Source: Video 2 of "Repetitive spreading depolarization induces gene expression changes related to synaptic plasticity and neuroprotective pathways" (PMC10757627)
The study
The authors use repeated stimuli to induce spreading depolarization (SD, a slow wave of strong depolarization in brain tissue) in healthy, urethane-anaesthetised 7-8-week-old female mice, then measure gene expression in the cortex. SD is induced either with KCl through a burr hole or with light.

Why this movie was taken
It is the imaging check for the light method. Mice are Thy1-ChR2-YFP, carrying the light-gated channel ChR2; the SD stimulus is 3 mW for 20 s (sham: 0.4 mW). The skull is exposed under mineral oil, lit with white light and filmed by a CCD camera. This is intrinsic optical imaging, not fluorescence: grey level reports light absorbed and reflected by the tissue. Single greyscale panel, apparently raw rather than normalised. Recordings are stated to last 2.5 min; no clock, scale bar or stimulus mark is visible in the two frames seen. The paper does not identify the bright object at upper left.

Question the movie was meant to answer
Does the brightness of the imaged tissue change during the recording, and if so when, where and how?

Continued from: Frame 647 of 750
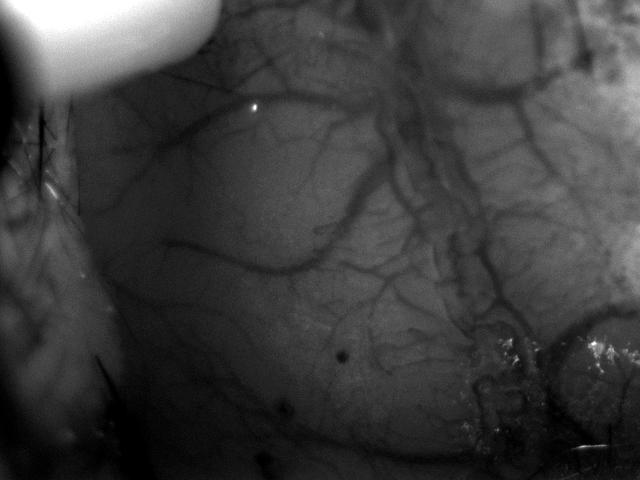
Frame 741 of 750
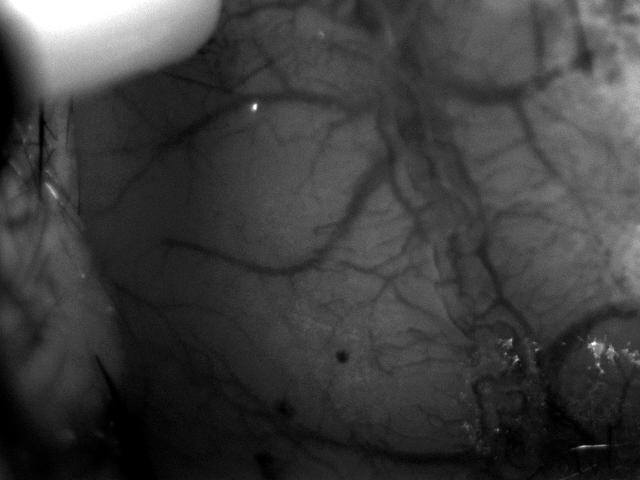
The whole stimulated hemisphere is now recovering toward its resting brightness, about 2 min after the light went off (if the movie spans 2.5 min). Over these last 19 s, the cortex between the veins improves from about 10% to 8% below its starting level, the medial cortex behind the transverse vein from 12% to 8%, and the far posterior cortex from 25% to 16%. Recovery therefore runs backward too, with the last places to be invaded still the darkest.

Ion gradients have probably been largely restored by now, because repolarization after spreading depolarization in healthy cortex typically takes about a minute or less. Vascular tone and oxygen balance recover more slowly; in wild-type mice a small, sustained fall in blood volume follows the wave [PMC8752088]. The remaining dimness need not mean persistent depolarization, and could reflect less oxygen in the blood that remains.

Fine branches lose a little of their contrast as the tissue brightens, which is not evidence of renewed constriction. The large veins keep their apparent calibre, and no second front appears. The ordered front identifies one propagating wave, although without an electrical recording here its depolarization is inferred.

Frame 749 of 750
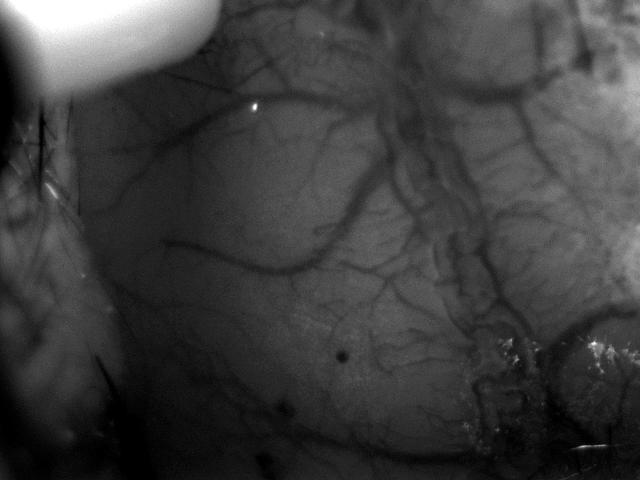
The cortex shows no new response in these last 1.6 s (if the movie spans 2.5 min). The stimulated hemisphere is still dimmer than before the light on both sides of the transverse vein, most in the posterolateral cortex, the large veins keep their course and apparent calibre, and no front enters either hemisphere. Full recovery of vascular tone and oxygen balance typically takes minutes or longer, so no visible step would be expected in so short a time.

Some fine branches, such as those in the posterolateral cortex, shift slightly in contrast, too quickly and weakly to be read as constriction or refilling; image compression may contribute.

The recording therefore ends with cortex that is about 6 to 9% dimmer across much of the hemisphere and about 15 to 20% dimmer posterolaterally, part of the way back to baseline. A light-triggered spreading depolarization followed by a slowly resolving change in oxygen or blood content explains this best; brightness alone cannot say which of the two dominates.

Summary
ChR2 neurons depolarise in light. If they release potassium and glutamate faster than pumps and astrocytes clear them, neighbouring cells depolarise and a wave can spread. Here scattering and haemoglobin absorption report it only indirectly. Times assume 750 frames span 2.5 min; "anterior" means the light-guide end, since no orientation is marked.

The cortex showed no clear change until about 8 s, when the stimulus light came on and saturated the image beside the guide. It ended at about 26 s, so roughly 18 s of light. The uncovered cortex near the guide was then about a tenth darker than before, with prominent dark branches. A pale front left the anterior vein at about 33 s, crossed the transverse vein at about 50 to 58 s and reached the far posterior vein at about 73 to 81 s. A dark phase followed, deepest at about 75 s anteriorly, 91 s between the veins, 110 s behind the transverse vein and 130 s posterolaterally. Every region then brightened partway back by 150 s.

This travelling sequence, absent from the opposite hemisphere, is strong optical evidence for a light-triggered spreading depolarization, probably with arteriolar constriction and then deoxygenation or a rebound in blood volume.

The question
Yes. The largest change is the stimulus: light floods the anterior hemisphere and spills beyond it from frame 43, is steady from frames 51 to 129, and is gone by frame 133. It is too fast and wide to be a wave.

The tissue response is smaller, mostly within 5 to 25%, but ordered. Each patch dims slightly as the front approaches, brightens by about 5 to 10% to near or just above its resting level as it passes, then falls to about 15 to 20% below rest, or 25 to 30% in the poorly lit posterolateral cortex. The pale front takes about 45 s from the anterior to the far posterior vein at nearly constant pace. The typical 3.9 mm/min in mice [PMC7393358] would make that stretch about 3 mm, which is plausible, but no scale bar confirms it. The backward-extrapolated front meets the guide during the light, so ignition probably occurred under the glare. At frame 749 much of the hemisphere is 6 to 9% dim and still recovering; the opposite hemisphere drifts by only 2 to 3% without a front. The KCl movie of the same paper shows a comparable one-sided pale front leaving its stimulus site. No sham was available to compare.

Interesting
1. Fine branches near the guide are darker just after the light than before it. Arterioles probably dilated through neuronal activity, or through light itself, which dilates them in mice lacking opsins [PMC5290324]. Confidence is high for the change, low for its cause. Vessel-diameter imaging in wild-type and ChR2 mice under the same light would test this.

2. During the light, the anterior part of the opposite hemisphere, lit by scatter, dims by about 5% within 10 s, yet no wave leaves it. This tissue may have responded below the threshold for ignition. Confidence is moderate. A DC electrode there, with graded light, would test it.

3. Pale then dark phases fit arterial constriction and haemoglobin desaturation, known in mice [PMC3728002], but cell swelling and its reversal could mimic both. Large veins become slightly darker without widening, which favours deoxygenated blood. Confidence is moderate. Multiwavelength haemoglobin imaging with laser speckle, including the 0.4 mW sham, would separate these.

